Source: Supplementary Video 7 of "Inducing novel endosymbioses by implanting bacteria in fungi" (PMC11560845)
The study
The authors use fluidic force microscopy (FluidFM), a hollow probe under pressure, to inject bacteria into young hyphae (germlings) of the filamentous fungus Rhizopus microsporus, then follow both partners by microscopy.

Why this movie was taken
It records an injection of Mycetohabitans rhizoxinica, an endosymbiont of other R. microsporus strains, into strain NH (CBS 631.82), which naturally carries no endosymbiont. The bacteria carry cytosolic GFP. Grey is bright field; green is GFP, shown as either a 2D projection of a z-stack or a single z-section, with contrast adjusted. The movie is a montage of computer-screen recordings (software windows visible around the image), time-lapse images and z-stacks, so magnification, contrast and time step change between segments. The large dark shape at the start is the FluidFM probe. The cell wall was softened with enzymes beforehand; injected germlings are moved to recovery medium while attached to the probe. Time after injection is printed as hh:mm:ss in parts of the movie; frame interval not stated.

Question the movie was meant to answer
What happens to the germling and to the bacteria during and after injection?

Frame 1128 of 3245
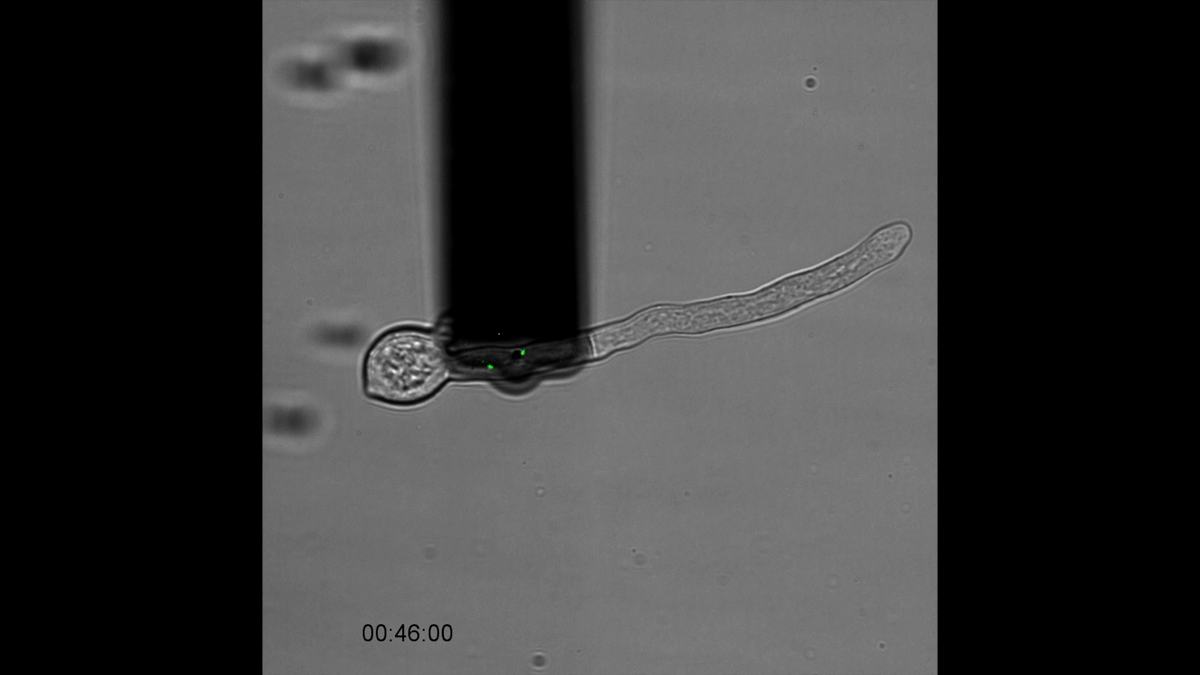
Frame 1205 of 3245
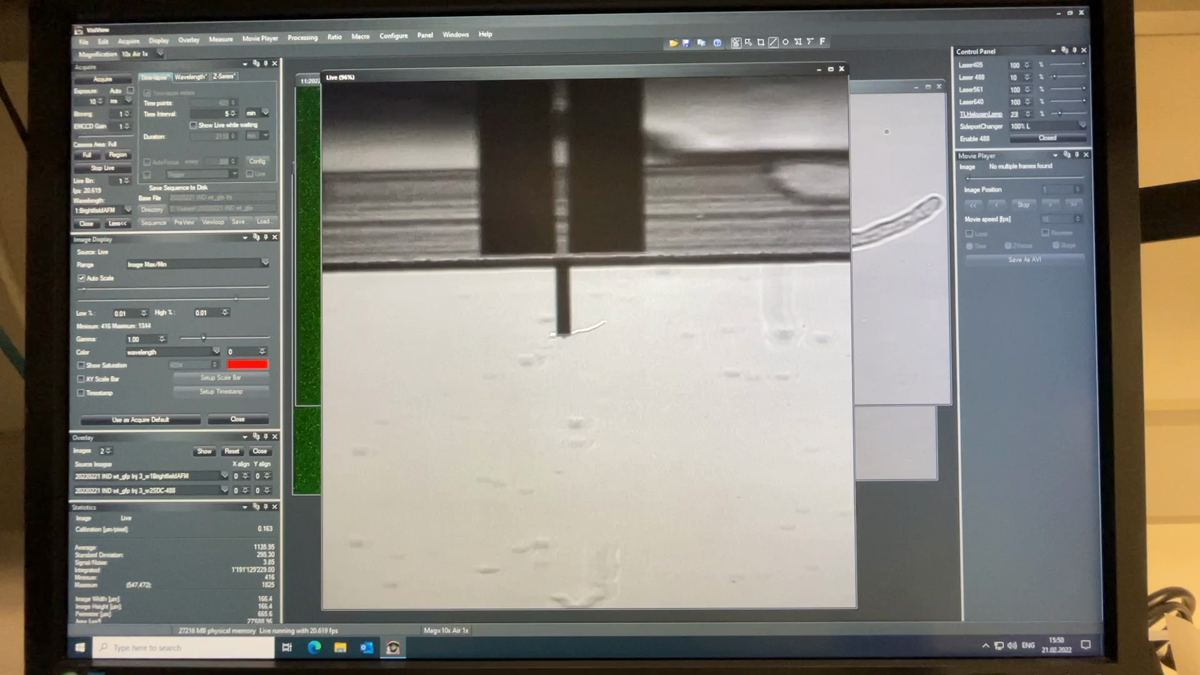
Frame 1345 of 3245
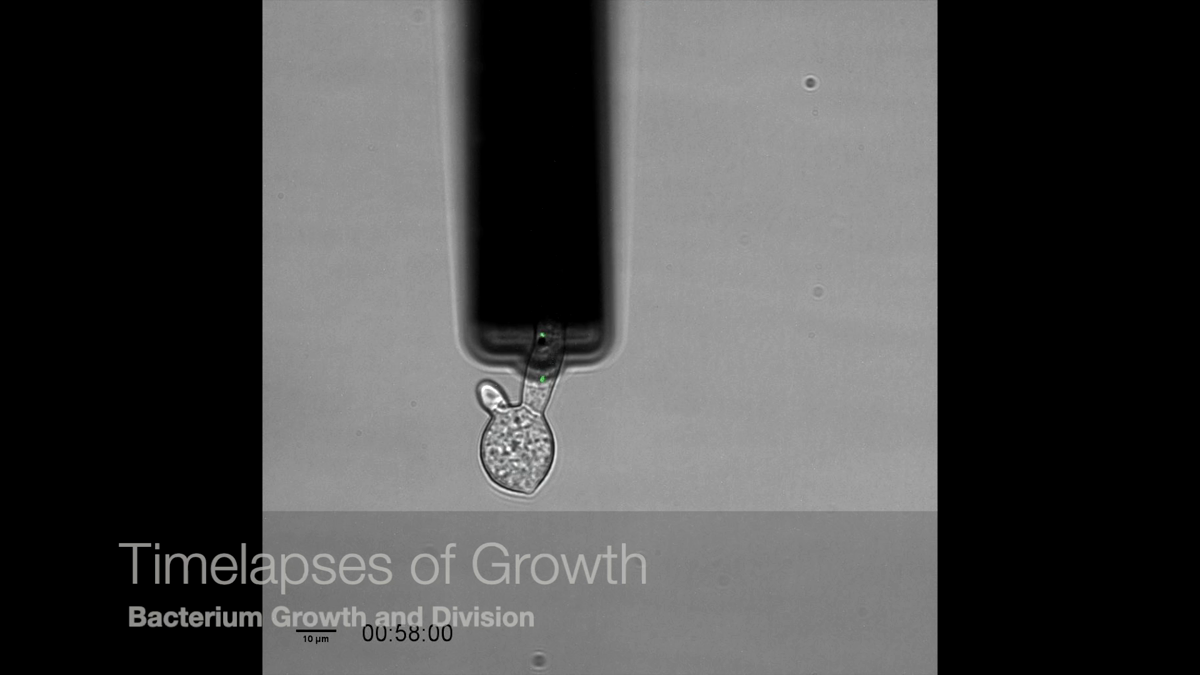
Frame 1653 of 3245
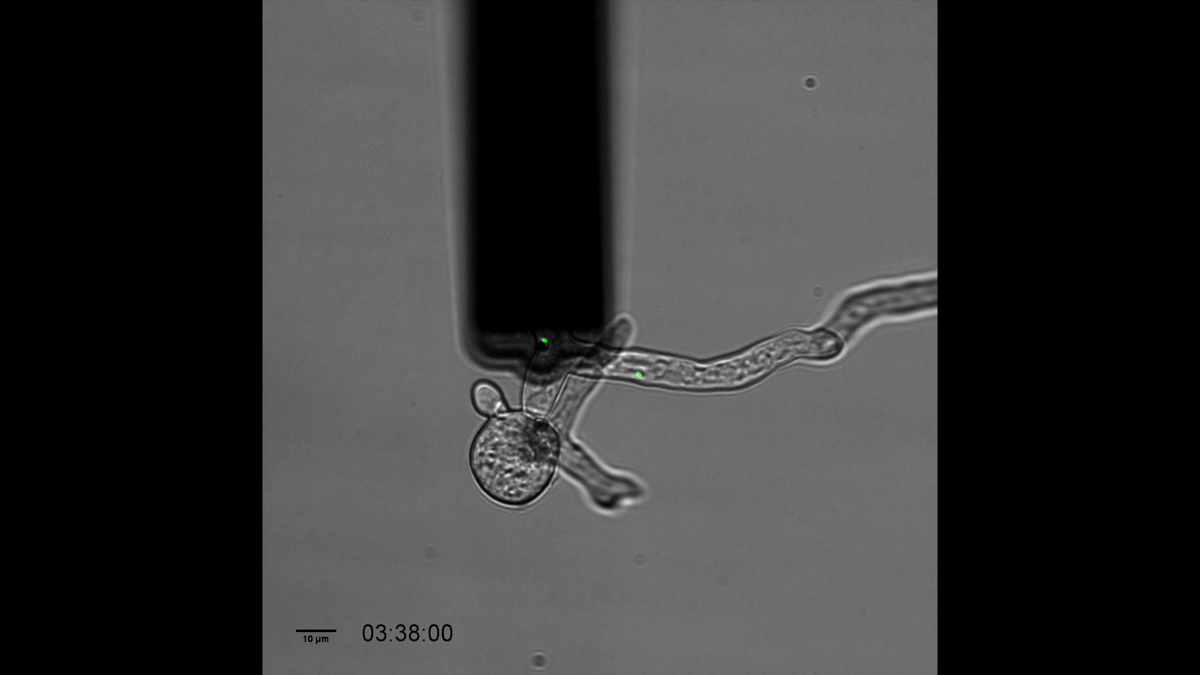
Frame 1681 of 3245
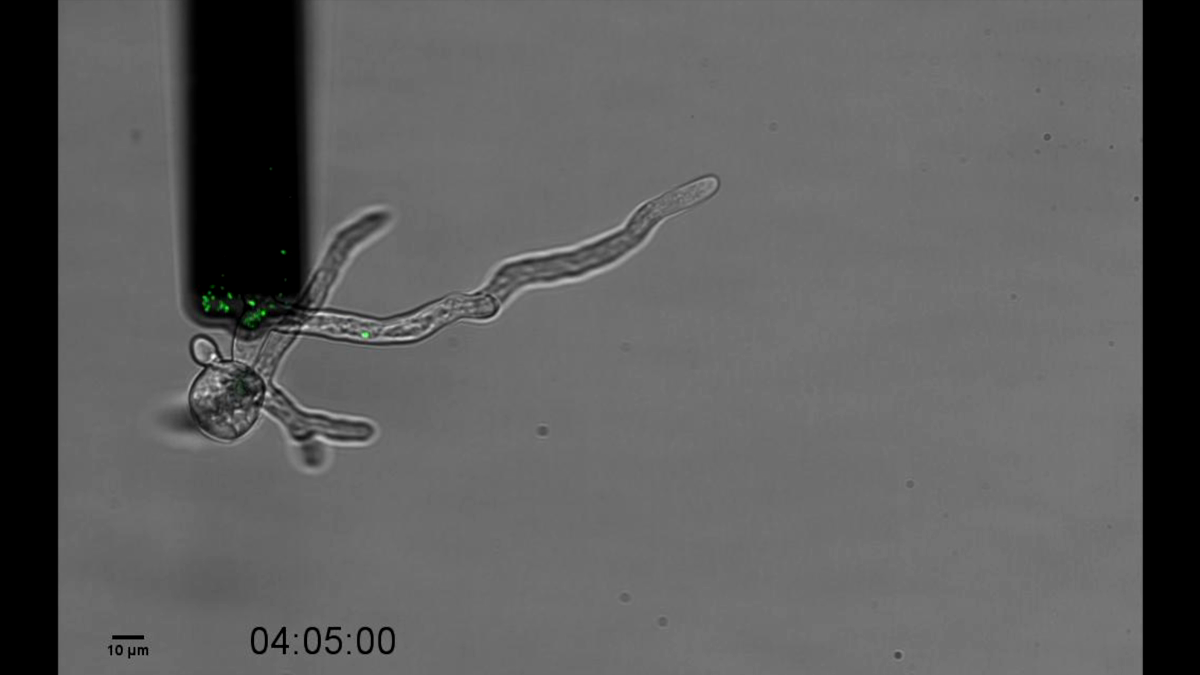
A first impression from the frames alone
Two cross-lines may isolate the wounded, bacterium-bearing segment, which then grows its own hypha. Frames: a sharp line crosses the tube just beyond the probe by 46 min (first noted at about 36 min) and is absent at 31 min. From 58 min a curved line spans the spore neck and is still visible at 01:34 and 02:33. Both GFP bacteria lie between them, and the hypha seen at 02:33 springs from this segment. Knowledge: mucoralean hyphae are mostly coenocytic but can lay down septa near damage. Inference: the fungus may have sealed a short wound compartment that regenerated on its own and carried the bacterium with it. If both walls are complete, a segment a few tens of micrometres long supplied most of a hypha roughly 750 µm long, which is a strong test of autonomy. Septation could also decide whether an injected endosymbiont is trapped or transmitted.

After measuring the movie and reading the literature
Injected fungal tube gains cross-lines, then regrows
In one young fungal filament injected with bacteria, what look like two new cross-walls appeared within an hour on either side of the puncture, and the short piece between them later carried a new filament into which a bacterium moved; whether the piece was truly sealed, and whether the puncture caused it, was not tested.

What is missing comes first. No wall stain, dye-exchange test or mock-injected germling is available for this case, so neither the cause nor the sealing of the segment can be settled from these movies. No calls remain to look further.

What is seen is clear in one germling. Just beyond the probe there is no cross-line at 31 min; a faint one appears at 36 min and a sharp one by 41-46 min. The ridge score reaches 68-75 grey levels against 10-38 before. One earlier frame scores as high as the 36-min frame, but elsewhere in the tube. After transfer, at 58 min, a second line spans the spore neck and stays for hours. Its formation was not filmed, and the germling was turned in the gap.

Between the lines lie about 35 µm of tube, by my estimate. A hypha leaves this stub by 02:23 and the spore has its own by 02:58. One GFP spot never leaves the probe aperture. Another stays in the stub and then moves into the new hypha. It was not seen to cross the neck line, but it is missed in some frames, faint extra spots occur, and an untested green glow appears in the spore.

Other movies support part of this. In Video 1 a neck line forms between 44 and 45 min without rotation, but GFP was missed in 14 of 31 sampled frames, so crossing is not excluded. Video 6 shows no line at 01:50 and a probable one by 03:20. Video 5 goes against a general rule: it was pierced too, yet no bracket had formed by 02:04 and growth resumed from the old tube. An early line therefore occurs in 2 of 4 germlings, both with M. rhizoxinica, and the full bracket in 1 of 4.

Injury septation is the likeliest cause (0.5), because Rhizopus stolonifer is reported to do this after apical injury. A response to the bacteria (0.2; septation known) or to the treatment (0.2) remains open. Autonomy of the fragment is weaker (0.3): the distal tube runs into the probe shadow and may have fed the hypha.

The paper says this pairing proceeds without inducing septum formation and cites this video. That may be true of septa around bacteria; for this germling it passes over the early lines by the wound. Its Fig. 2b starts later, at 3 h 50 min. What remains new is a single timed case of a known kind of response.

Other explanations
1. Septa are a response to the bacteria. For: early lines in 2 of 2 M. rhizoxinica and 0 of 2 E. coli injections; septa around E. coli and MTAL-deficient M. rhizoxinica are reported. Against: few bacteria, early onset, and no spot above threshold at the distal line. Cause 0.2.
2. Ordinary septation, or enzyme softening, osmotic change or probe contact. For: no control germling; Videos 5 and 6 show that piercing is not sufficient. Against: the lines bracket the puncture here. Cause 0.2.
(Other or mixed causes 0.1; injury 0.5.)
3. Neck line is a spore-coat rim or fold seen after turning. For: onset falls in the transfer gap; the short neck mark in Video 5 may be such a structure. Against: it spans the neck for hours, and the Video 1 line forms without rotation. 0.15.
4. Distal line is the probe edge or focus. For: one earlier frame (1069) scores as high as frame 1117. Against: fixed place, rising contrast, full visible width. 0.05-0.1.
5. The hypha was fed by the distal tube or the spore through a leaky or incomplete wall. For: at 58 min the tube runs on into the shadow; no exchange test. Against: the distal line looked complete at 46 min, and the neck line persisted. 0.5; this rival limits the autonomy claim.

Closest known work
Nearest opened: PMC7138781 (passages). R. stolonifer hyphae placed a septum after apical injury, the same kind of response in the same genus. The passage was cut off before the distance and I did not see its timing. It differs in using cut mature hyphae without bacteria; there, isolated 500-1000 µm regions grew poorly and did not form apical or basal branches.
PMC10746252 (passages): septa in R. microsporus carrying MTAL2- or MTAL3-deficient M. rhizoxinica; it cites Richter 2023 (PMC10337650, not opened) for MTAL1 and trapping. Same partners, but in established colonisation with mutants.
PMC11560845 (source, passages): septa around dense E. coli; compartments in the Video 1 legend.
PMC10964749 and PMC7989550 (titles and openings only): hyphal healing in mycorrhizal fungi.
Left as new: timing of a two-line bracket in one injected germling, and the hypha that leaves the stub carrying a GFP spot.

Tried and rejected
Probe edge, focus or splice for the distal line: made unlikely by position and rising contrast within one time-lapse, despite the high score at frame 1069. Turning effect for the neck line: not excluded. Brightening the probe shadow to find the distal tube: nothing recovered. General rule that piercing brackets the wound with septa within an hour: rejected, 1 of 4 germlings. Proof in Video 1 that bacteria cannot cross the line: not obtained; in 31 sampled frames GFP was detected in 17 and missed in 14, the tracker first finds a spore spot at frame 334, after the line formed, although pictures show one in the spore at frame 241. It may have entered before closure or through a leaky wall. First picture of a check was cropped wrongly and not used. Searches for Mucorales wound septa gave mostly clinical papers, so a missing hit is weak evidence.

